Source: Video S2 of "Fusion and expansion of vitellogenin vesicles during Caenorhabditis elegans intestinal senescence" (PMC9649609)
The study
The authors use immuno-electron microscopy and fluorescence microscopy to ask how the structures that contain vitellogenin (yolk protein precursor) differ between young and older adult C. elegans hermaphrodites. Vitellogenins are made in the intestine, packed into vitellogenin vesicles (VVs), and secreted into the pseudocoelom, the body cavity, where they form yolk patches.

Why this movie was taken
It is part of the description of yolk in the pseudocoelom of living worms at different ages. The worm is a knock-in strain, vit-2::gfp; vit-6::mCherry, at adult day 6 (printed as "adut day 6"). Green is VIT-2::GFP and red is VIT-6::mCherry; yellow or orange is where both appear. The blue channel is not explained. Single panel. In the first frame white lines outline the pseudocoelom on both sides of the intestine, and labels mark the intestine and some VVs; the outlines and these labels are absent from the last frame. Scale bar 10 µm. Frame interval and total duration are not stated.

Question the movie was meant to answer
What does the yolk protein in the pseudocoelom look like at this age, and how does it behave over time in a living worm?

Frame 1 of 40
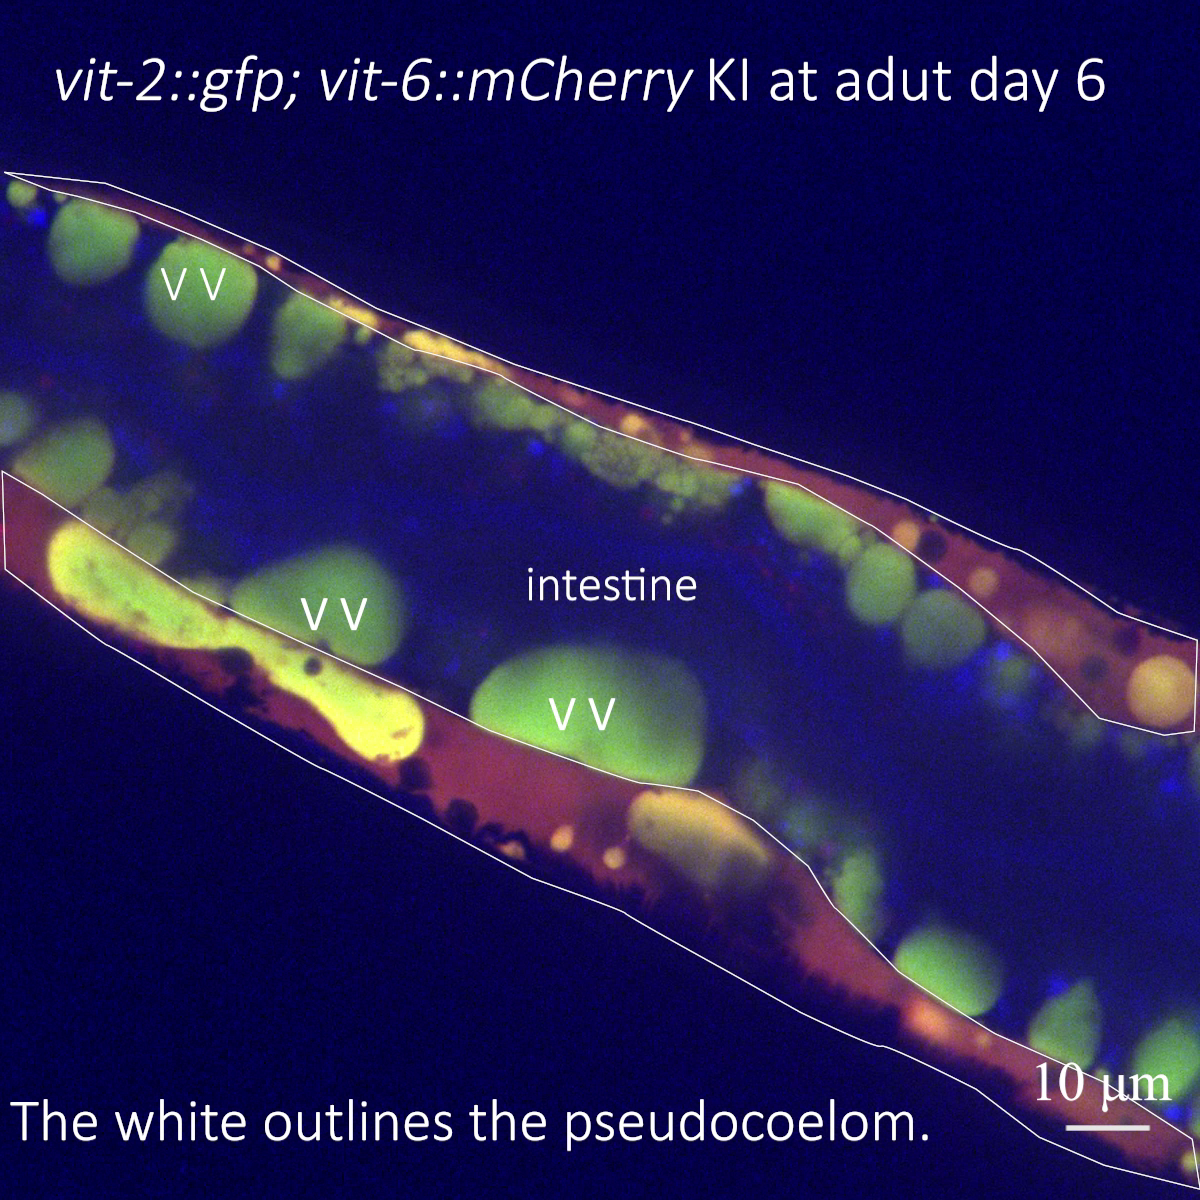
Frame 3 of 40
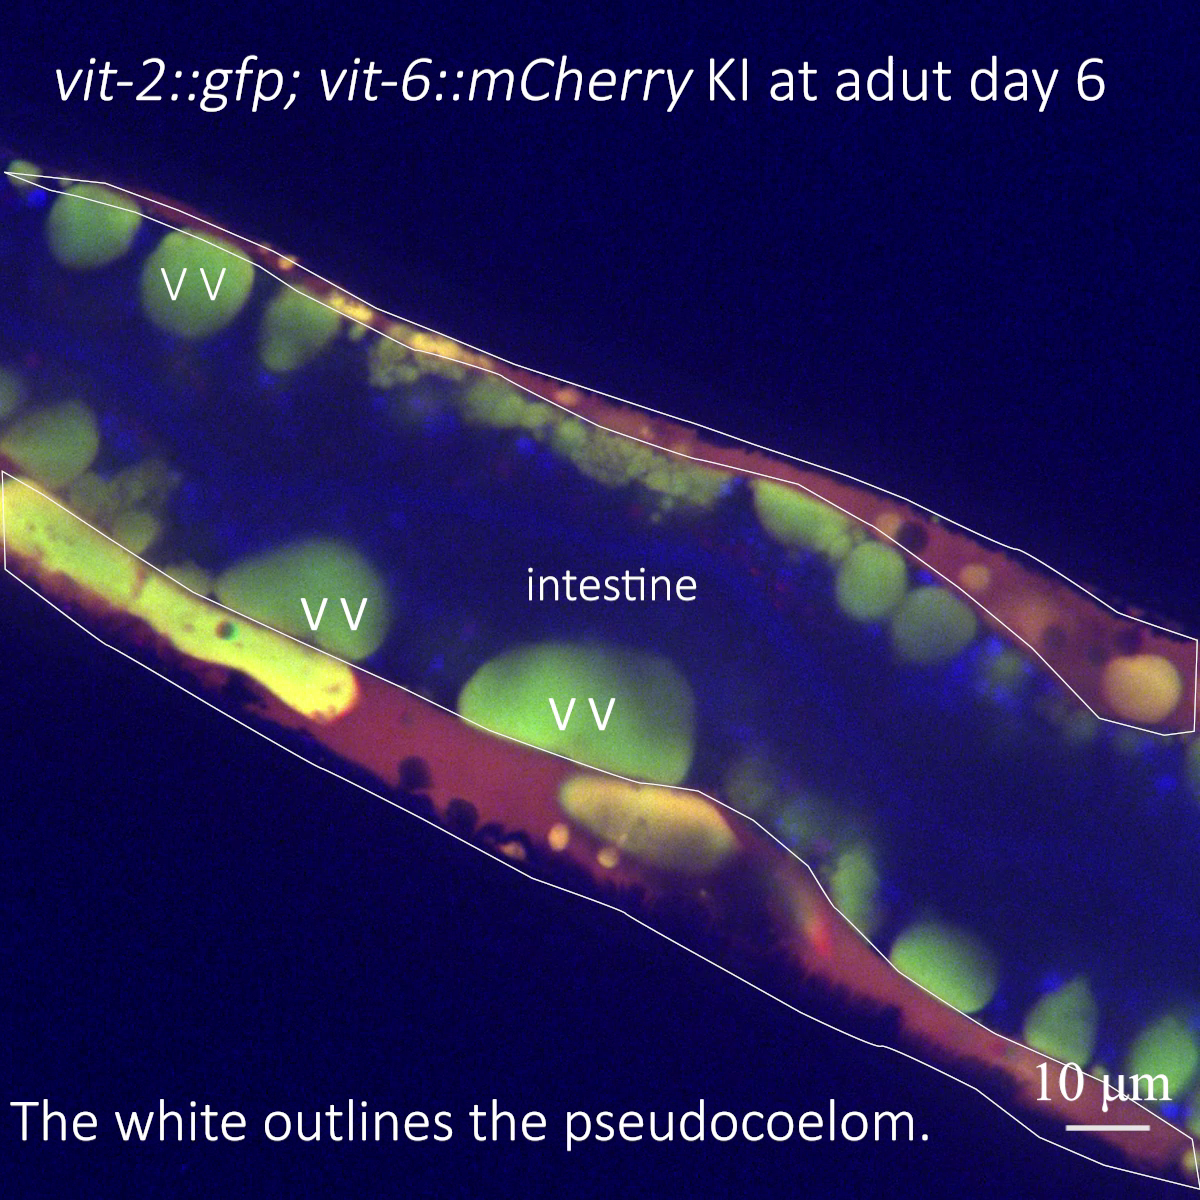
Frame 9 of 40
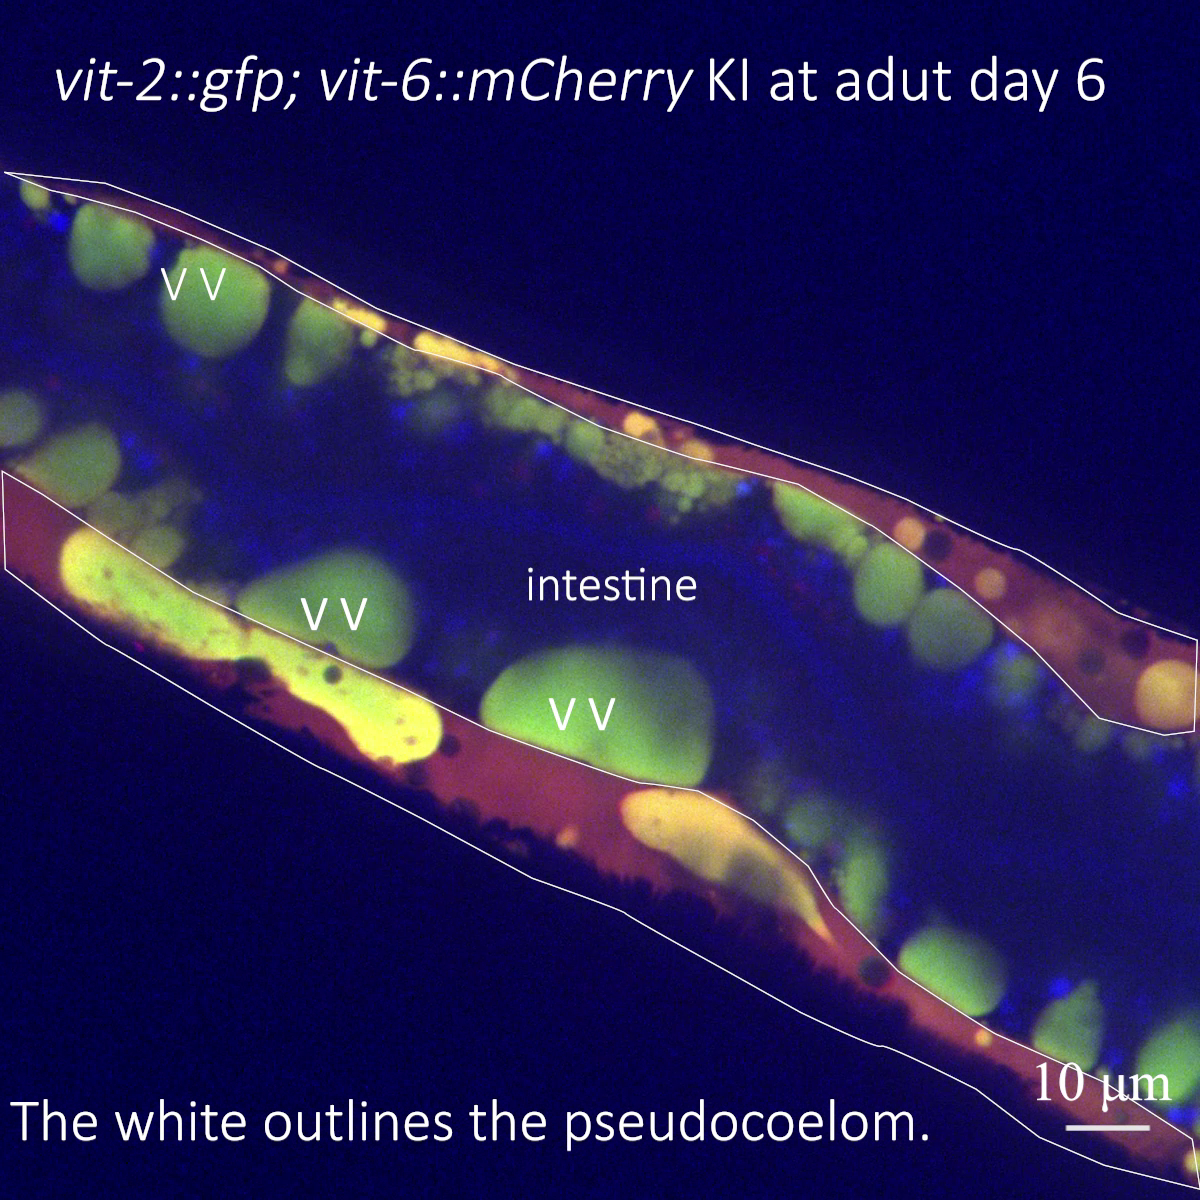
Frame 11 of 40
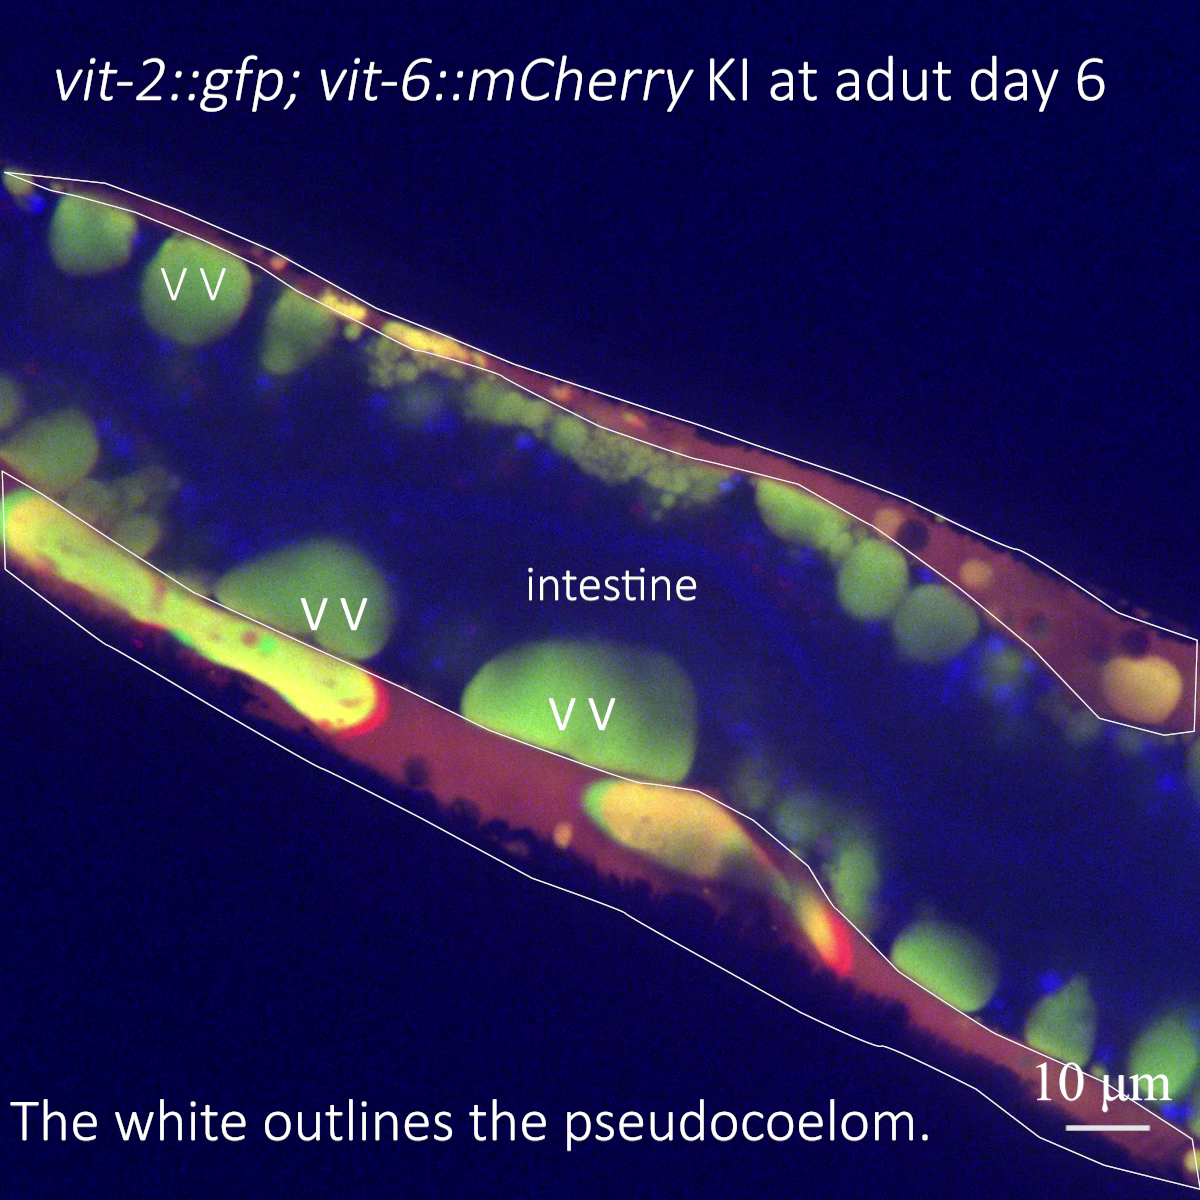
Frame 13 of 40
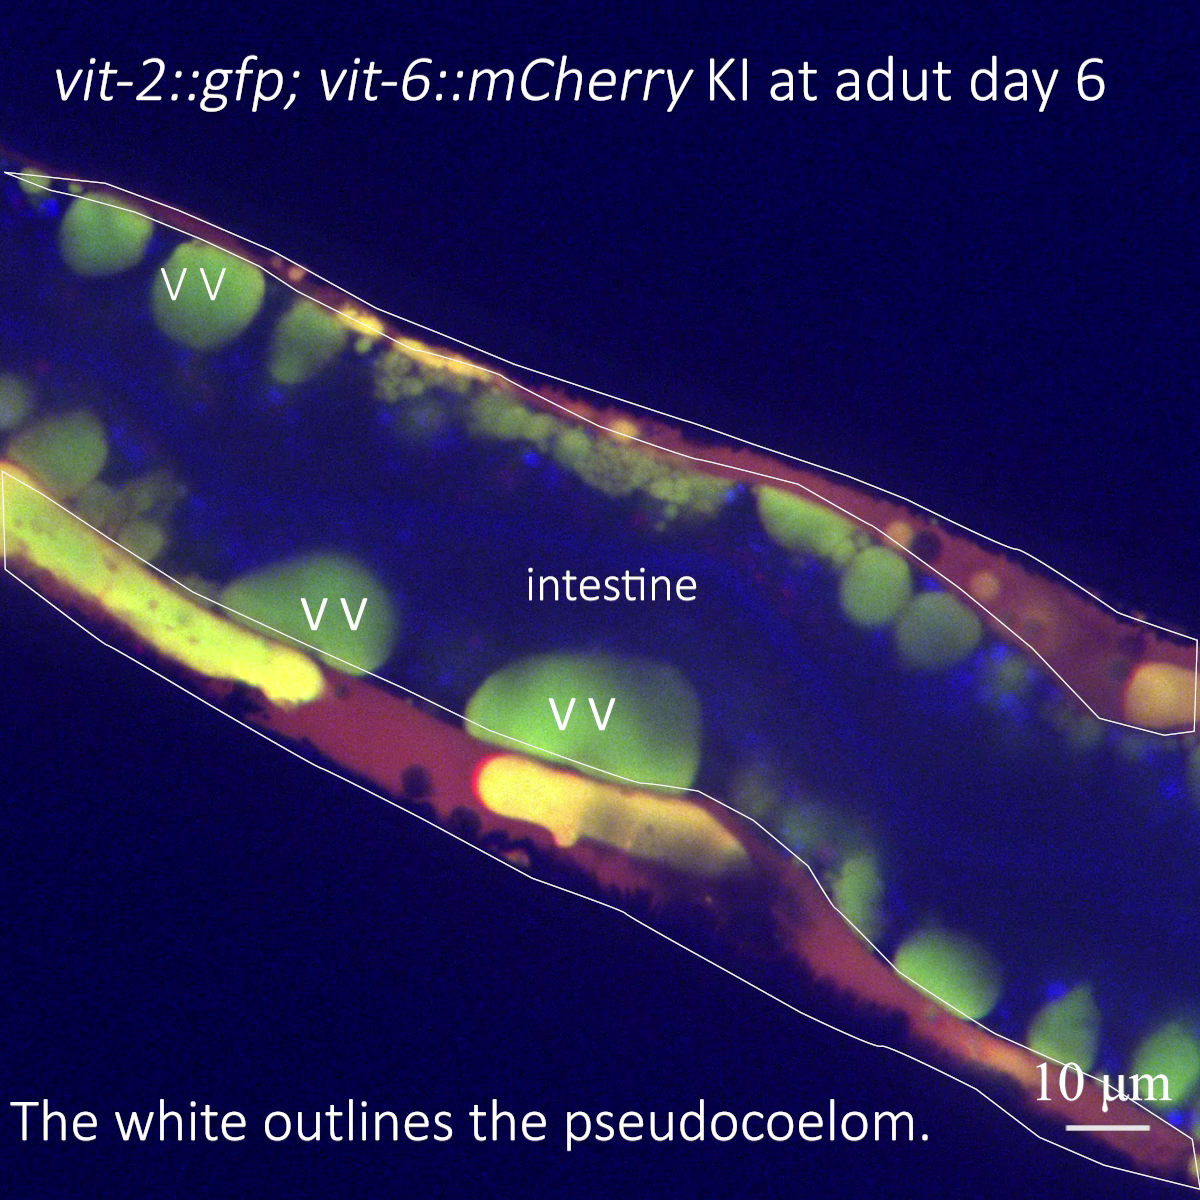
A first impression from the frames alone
VIT-2 and VIT-6 are shared differently between three compartments: VIT-2-rich VVs, VIT-6-rich VIT-2-poor fluid, and patches rich in both. Frames show: throughout the movie large VVs are dominated by VIT-2::GFP, the cavity fluid by diffuse VIT-6::mCherry, and patches are bright for both with sharp margins. Inference: if patches were simply released VV content, they should look like VVs, yet they carry relatively much more VIT-6. Either VIT-6 leaves by a route that stores little in large VVs, or patches concentrate VIT-6 after secretion while excluding the fluid, as coexisting phases would. A cleaved soluble tagged fragment could also fill the fluid (VIT-6 cleavage after secretion is known). mCherry may outlast or tolerate acidic compartments better than GFP, so loss of GFP fluorescence in the fluid is a further alternative.

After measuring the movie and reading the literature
Two yolk proteins separate in old worms' bodies
In one day-6 worm carrying two colour-tagged yolk proteins, the body fluid is rich in red (tagged VIT-6) and poor in green (tagged VIT-2), while the dense yolk patches floating in it hold both and the gut vesicles are mostly green; whether intact VIT-6 or only a red-tagged piece of it fills the fluid has not been tested.

What is untested comes first: no tag swap, no blot of body fluid, no VIT-6 antibody and no single-label control was available, so the cause of the colours is open.

In one day-6 worm with VIT-2::GFP and VIT-6::mCherry, yolk protein occupies three places with different colour balance. Gut vesicles are green-dominated, the cavity fluid is red with little green, and patches are bright in both. Median red/green display ratios are about 0.73, 2.3 and 1.05 in 12 of 12 frames. Those classes were partly chosen by colour, but hand-placed regions agree: 8 of 8 vesicle, 11 of 11 patch and 6 of 6 fluid regions fall in separate ranges. Fluid has about as much red as vesicles, slightly more at the median, and a third of the green; brightness settings or GFP bleed-through do not readily create that, although one vesicle edge is redder than fluid.

Is it the proteins or the tags? In Video S1 the red tag is on VIT-3. Secreted yolk is somewhat redder than vesicles, but fluid and droplets nearly match (0.67 against 0.62, one worm). In stills from days 4 to 9, 5 of 6 VIT-6 panels show redder fluid around paler patches; 0 of 6 VIT-1 panels do, though only about 2 can be judged; VIT-3 panels are mixed. A generic loss of GFP should have reddened the fluid in every strain. It may still explain the small vesicle-to-secreted shift, because tag colours clearly change in young worms. There the VIT-6 strain's fluid is weakly green at day 1, so the pattern belongs to older worms.

The best explanation, at about 45%, is that VIT-6-derived yolk protein is enriched in fluid while VIT-2 is packed into patches. The two proteins are known to belong to different lipoprotein particles, but that scheme predicts VIT-3 should follow VIT-6, and it does so weakly at best, so I rate particle identity as the cause at about 20%. Native anti-VIT-2 gold falls into low and high clusters at day 6, supporting uneven VIT-2 but saying nothing about VIT-6. The main rival is a soluble tagged piece, because VIT-6 is cleaved after secretion; these data cannot tell it apart. The first reader's separate exit route is untested.

One of three patches keeps a lower ratio than the others in 19 of 19 frames, a hint that patches are not fully equilibrated.

The paper shows these colours but neither describes nor measures them. The nearest paper opened reports both proteins together in pools. What remains new is the VIT-2-poor, red fluid beside them; two relevant papers could not be read.

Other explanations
1. Soluble mCherry-bearing fragment from VIT-6 (about 30%). For: VIT-6 is cut in the pseudocoelom, so this too predicts a VIT-6-specific red fluid that builds up with age; the tag, if C-terminal, sits on the YP115 part. Against: YP115 and YP88 are reported to stay together and disulfide-linked to YP170A. No blot of it was found in the paper. The data here do not separate this from the best explanation.
2. Generic fluorophore effect: GFP loss, mCherry persistence or slow maturation (about 12%). For: droplets are green and embryos orange in young VIT-1 and VIT-3 worms, so tag age or chemistry shifts hue; the VV-to-secreted shift in Video S1 may be this. Against: Video S1 fluid is not strongly red, nor is fluid in VIT-1/VIT-3 stills. The VIT-1 comparison rests on few judgeable panels.
3. Per-image scaling or single-animal variation exaggerating the strain difference (about 10%). For: panels clearly differ in colour scaling; one movie worm per strain, and ages differ (AD 6 v AD 5). Against: comparisons are within image; 5 of 6 VIT-6 panels agree.
4. Bleed-through or haze as full cause (about 3%): cannot give fluid with as much red as VVs and a third of the green.
5. Liquid phases at full equilibrium: sharp rounded fusing patches fit; persistent differences between patches (3 patches) argue against one equilibrated composition. It describes the state and is compatible with 1 or the best explanation.

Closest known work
Nearest: PMC6108400 (Ezcurra 2018; passages opened): VIT-2::GFP and VIT-6::mCherry co-localize within pseudocoelomic pools. Same protein pair and both in patches; the passages do not separate fluid from patch, and its Figure S2C was not seen. Left as new: the VIT-6-red, VIT-2-poor fluid beside patches rich in both.
PMC6736625 (Perez and Lehner review; passages opened): particles B = YP170B dimer, A = YP170A+YP115+YP88; VIT-6 cleaved after secretion. Same: the two proteins belong to different particles. Differs: biochemical, no location.
PMC10105328 (passages opened): repeats the A/B scheme; no location.
PMC6625598 (Sornda 2019; passages opened): YP170 and YP115 accumulate with different timing; gels, not location.
PMC12507027 (passages opened): VIT-2::GFP or VIT-6::mCherry droplets in recycling endosomes; no two-colour ratio.
PMC8492707 (passages opened): vented yolk, VIT-2::GFP.
Not available: Mo 2025 PMC11841073; Zhai 2024 loae025 not found, which may describe the same strains. The novelty statement is limited by these two.

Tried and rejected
Display scaling and bleed-through as full explanation: rejected by the channel comparison, with the caveat that the red difference is small and not strict. Duplicate frames: found, counted once. Saturation: excluded in a check. Bleaching or change over time: class medians flat. Generic mCherry effect: tested on Video S1 and on VIT-1/VIT-3 stills; it may explain the smaller VV-to-secreted shift. Dropped from the first version: the ranking VIT-1 < VIT-3 < VIT-6, because VIT-3 stills are mixed (redder 2, similar 2, greener 1 of 6, one not separable) and VIT-1 fluid is judgeable in about 2 of 6; also dropped: a general claim about patch compositions (only 3 patches, one robust difference). Video S1 limits: the fluid class used a ratio cut at 0.57; hand regions give 0.61-0.74 for 4 fluid spots and 0.49-0.51 for 2; those 2 may be mis-placed on gut or VV haze, or may be real contrary values. Supplementary stills could not be measured, only judged by eye.

